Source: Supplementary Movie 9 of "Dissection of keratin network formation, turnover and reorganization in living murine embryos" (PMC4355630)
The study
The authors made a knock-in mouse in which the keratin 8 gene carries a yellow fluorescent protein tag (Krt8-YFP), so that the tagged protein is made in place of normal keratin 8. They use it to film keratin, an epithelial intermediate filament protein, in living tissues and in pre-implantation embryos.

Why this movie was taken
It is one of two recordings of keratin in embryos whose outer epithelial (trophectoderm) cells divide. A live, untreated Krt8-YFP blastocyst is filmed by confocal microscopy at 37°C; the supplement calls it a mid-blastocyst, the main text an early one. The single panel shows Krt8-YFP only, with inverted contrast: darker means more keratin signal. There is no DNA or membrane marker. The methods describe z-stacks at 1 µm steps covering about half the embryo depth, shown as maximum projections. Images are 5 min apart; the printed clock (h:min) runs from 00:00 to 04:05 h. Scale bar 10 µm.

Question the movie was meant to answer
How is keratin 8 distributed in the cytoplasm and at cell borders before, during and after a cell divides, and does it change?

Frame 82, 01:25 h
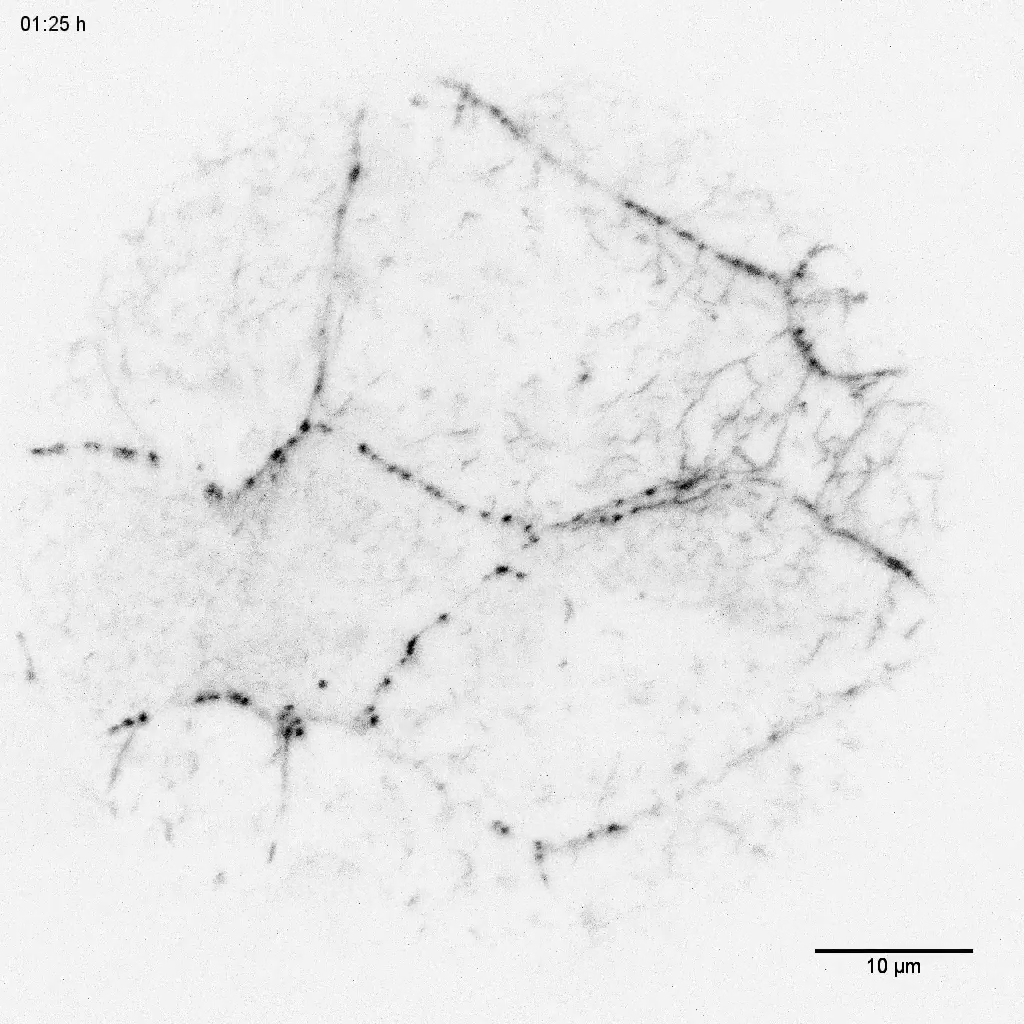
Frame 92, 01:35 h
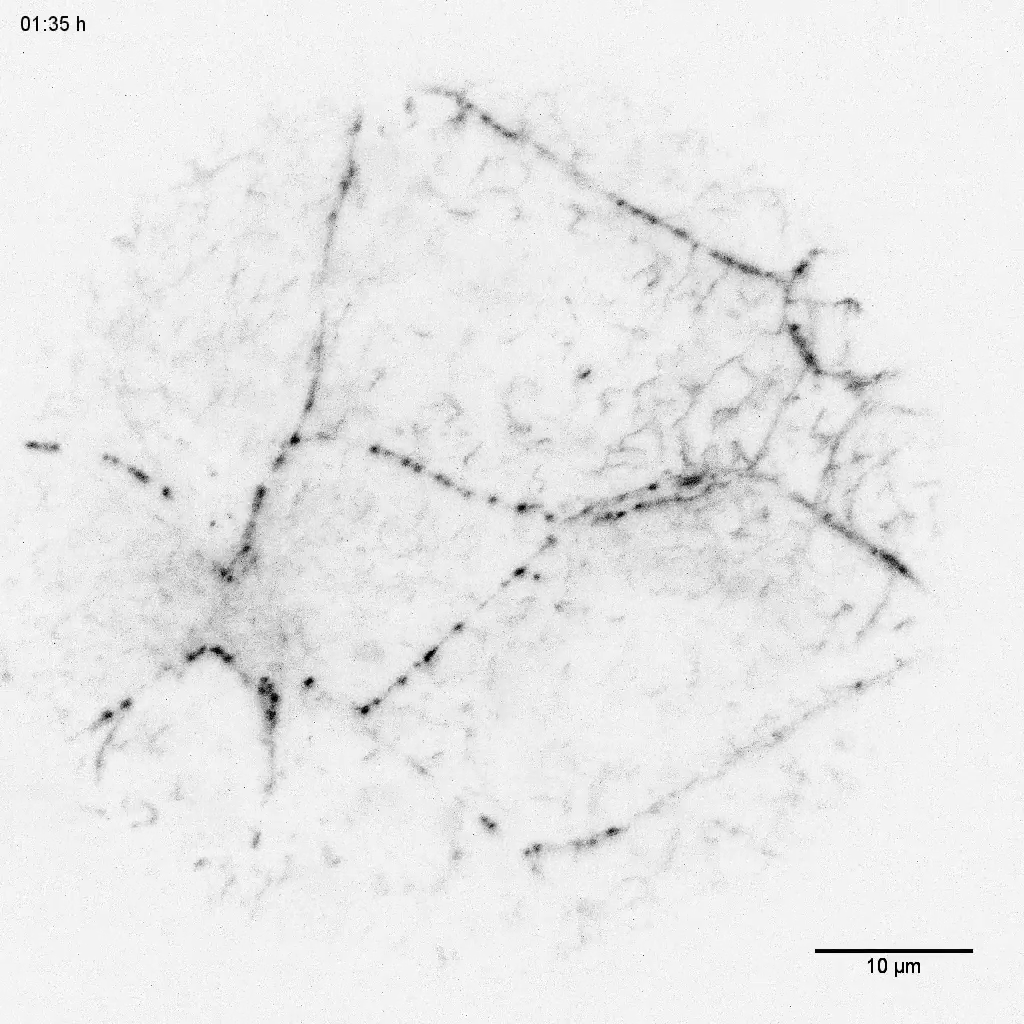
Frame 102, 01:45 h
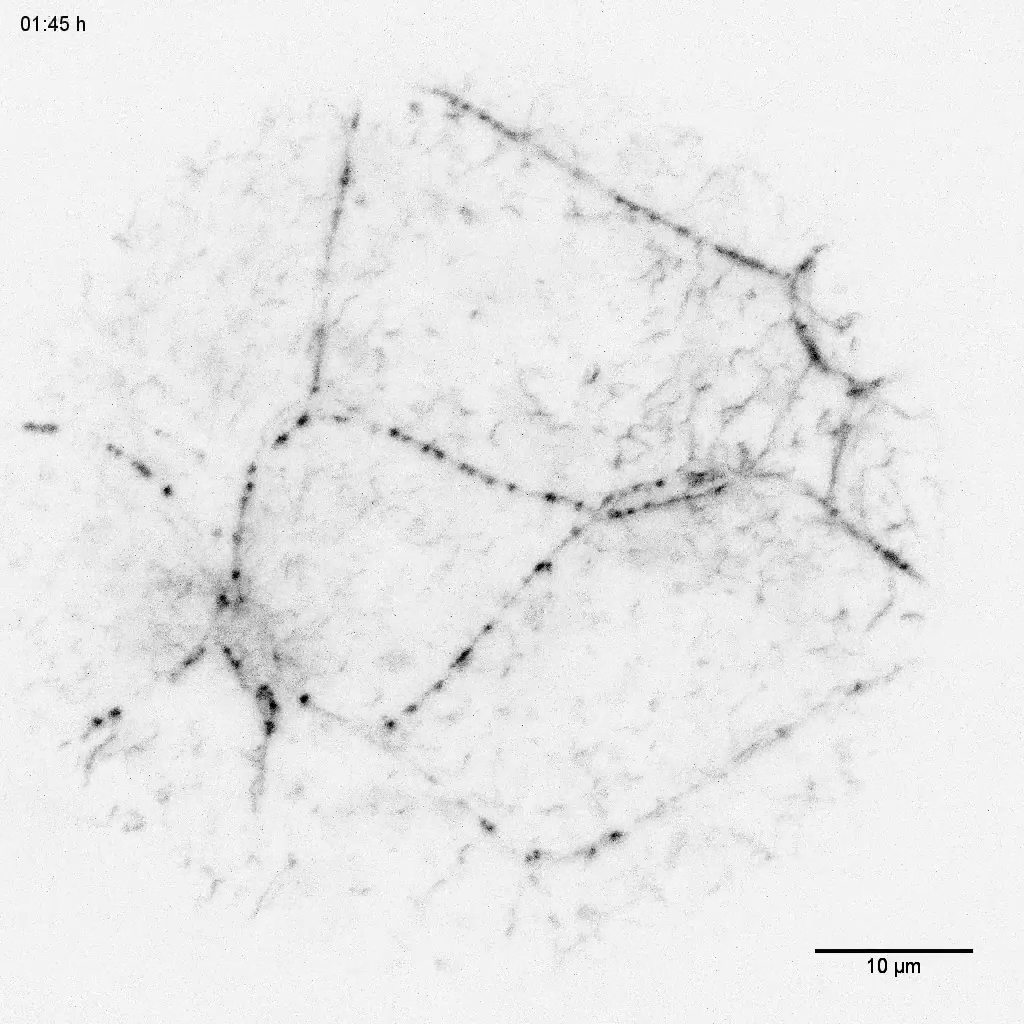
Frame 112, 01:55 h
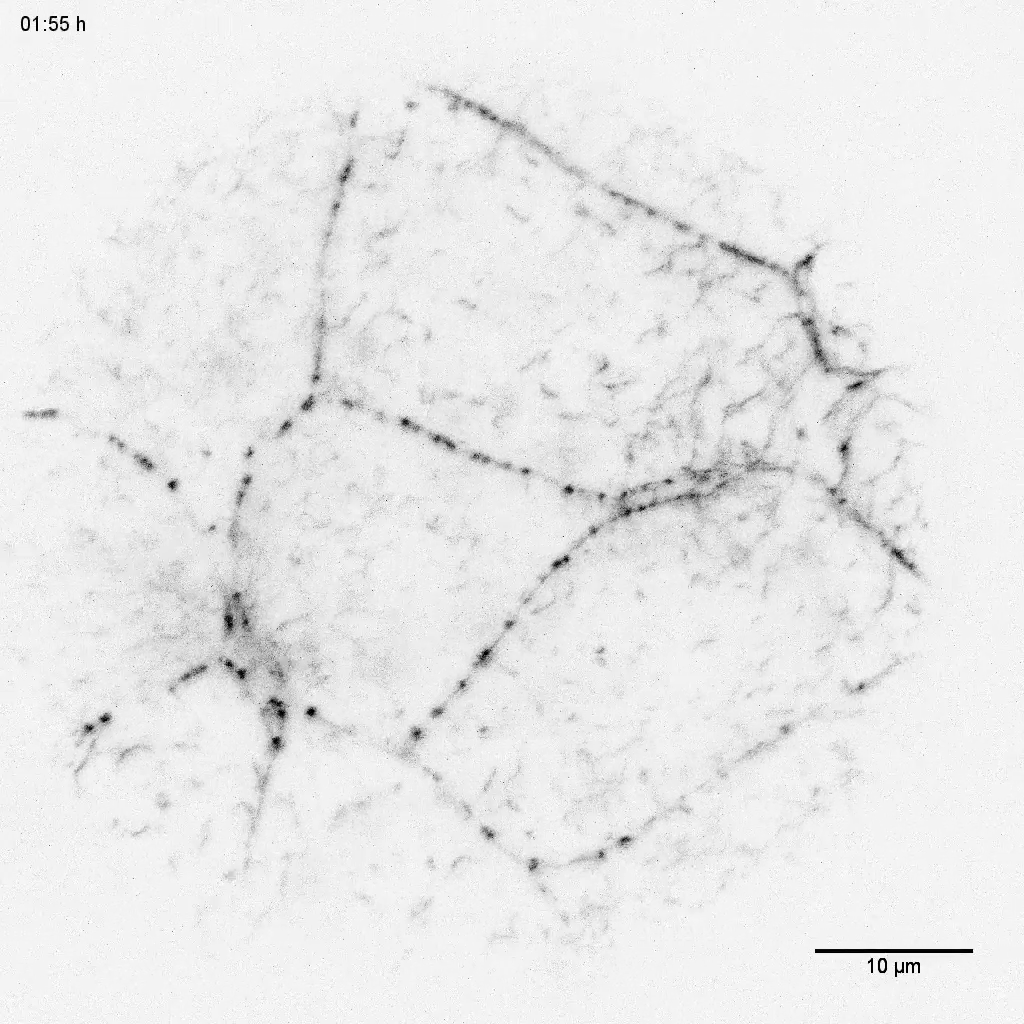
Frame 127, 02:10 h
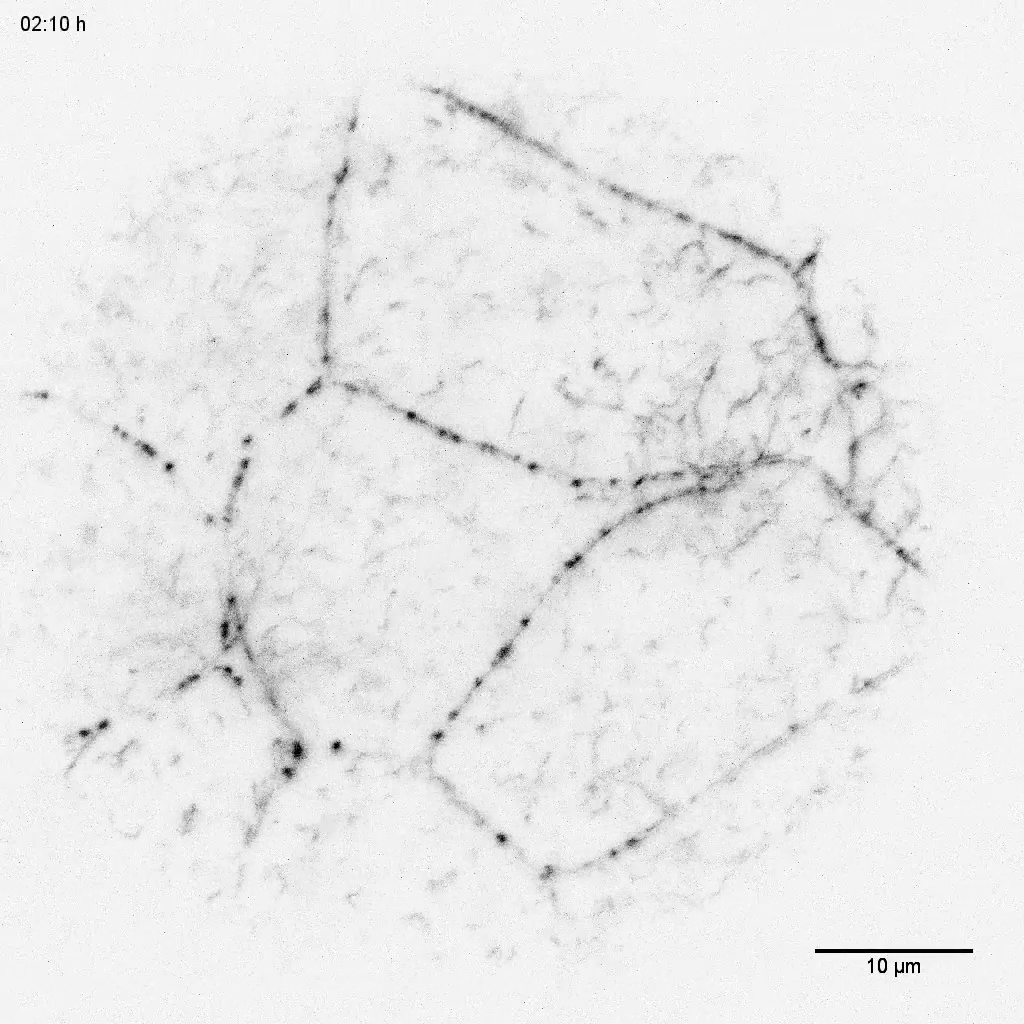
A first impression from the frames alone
An aster-like keratin cloud forms at the furrow and outlasts haze clearance elsewhere. Seen: as the furrow cuts in (01:25-01:35 h), haze becomes densest around the bridge. By 01:45-02:05 h fine streaks radiate from it into both halves, and some remain at 02:25 h, while haze in the rest of the right half has cleared. Inference: reassembly may start at the crowded border beads, or keratin may follow midzone microtubules or furrow actin. It may reinforce the bridge or help divide keratin between the daughters. A dispersed pool compressed at the waist, or overlapping folded membranes, would give density but less easily radial streaks.

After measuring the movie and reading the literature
Keratin gathers around one dividing cell's waist
In one division filmed in a live mouse blastocyst, diffuse keratin thickened around the narrowing waist of the cell, turned partly into fine strands pointing into both daughters, and was still denser there about an hour after the haze had cleared from the larger daughter; a second division filmed in another embryo did not show the dense cloud.

When the outer cell on the left of this blastocyst divides, its keratin does not clear evenly. As the furrow cuts in, signal around the waist rises from 11.9 grey levels above background at 01:15 to 28.9 at 01:40, while the middle of the right daughter falls from 15.2 to 10.3 and a neighbouring cell shows no matching rise. By 02:00 the right daughter is near its final level, but the waist is three times brighter; it is half-way back at about 02:30 and level at 03:00-03:45. Nine positions on other borders show nothing similar. Fine strands appear by eye from 01:40-01:50 and run into both daughters. Their radial order is modest: four of eight images from 01:50 to 02:25 reach the top 2% of 300 control positions, and earlier images do not. So the cloud and its persistence are confirmed in one cell; 'aster' is generous.

The cause was not tested and cannot be with one keratin channel in maximum projection. The cell narrows as the signal rises, and summed signal round the waist grows by only 19% from 01:15, or 37% from 01:05. That leans towards gathering of keratin already there. Persistence and streaks suggest that some of it then reassembles on the crowded border beads. The same group later reported keratin forming beside desmosomes in this mouse line (PMC7010626). Bridge microtubules, furrow actin or folded membrane remain open.

The count is against a general rule. Of two divisions that can be scored, one shows the dense cloud. In Movie 10 the isthmus is pale, with comb-like streaks along one edge and filaments later converging on it; the other marked division there is partly out of view. Stars and fans of keratin also occur in cells that are not dividing in Movie 9, and fine contrast at the waist stays raised after the cloud has gone. No cloud was seen in the non-dividing frames viewed of Movies 6 and 7; Movie 6 belongs to the same recording as Movie 10.

The paper prints the cloud in Fig. 7c''-c''', but the text and legends read say only that diffuse fluorescence is cleared at the end of mitosis. Ten searches found no keratin fan at a cytokinetic bridge, in an abstract-only index. What is left as new is small: an undescribed local exception in a published panel, one cell, and a likely new setting for known keratin behaviour at cell borders.

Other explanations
1. Keratin held or organised by bridge microtubules or furrow actin (about 25%). For: two-sided fan at the new interface, long persistence. Against: fans also occur without division; pale isthmus in Movie 10. Untested: no marker.
2. Optical or geometric effect: soluble haze or folded membrane stacked in a maximum projection (about 20%). For: summed signal rises only 19-37% while the area shrinks. Against: persistence after haze has gone and visible streaks; a soluble pool should equalise with the daughters in minutes (inference). Folded membrane cannot be excluded without z-planes.
3. Ordinary interphase particles that happen to point at the bridge (about 5%). For: alignment reaches the top 2% in only 4 of 8 images and fans exist elsewhere. Against: density and sequence.
4. Repeated frames, saturation or global intensity drift: checked and not supported; neighbour cell and other borders show no matching rise. Local focus change at the waist was not separately testable.

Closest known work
Nearest opened: PMC7010626 (keyword passages plus the blastocyst and early HaCaT results). Same: same mouse line; keratin particles form and elongate next to desmosomes; radial desmosome-anchored filaments. Differs: the passages read do not treat cell division or a cleavage bridge. Left as new: the place and time, i.e. a local, transient keratin cloud with strands at the waist of one dividing cell.
PMC4355630 (source, opened): shows the cloud in Fig. 7c but does not describe it in the passages read.
PMC9751397 (opened by keyword only): Krt8 reporter in early embryos; cites Lim et al. 2020 for actin hindering redistribution of keratin at division, giving unequal inheritance. Nothing found on the furrow. Lim et al. was not available in the search and not read.
PMC3749163 (search opening only): mitochondria recruited to the furrow in HeLa cells; different cargo.
PMC3861614 (search opening only): mitotic vimentin phosphorylation and cytokinesis; different protein.
From memory, unchecked leads: cultured-cell work on keratin networks starting from the cell cortex after mitosis, and the interphase microtubule bridge of early mouse embryos. Ten searches ran; none returned a keratin fan at a cytokinetic bridge, but the index covers titles and abstracts of open papers only.

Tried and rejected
Repeated frames, saturation and global drift as causes: not supported. Radial order before 01:50: none detected. Fine contrast as evidence of streaks: dropped, because it stays high after the cloud has gone. Large-scale import to the bridge: little support, +19% to +37%. Clean repeat in Movie 10: not found. Fan on the right-hand border as a relic of an earlier division: present from 00:00, untestable. Equal sharing between daughters or reinforcement of the bridge: untestable here.

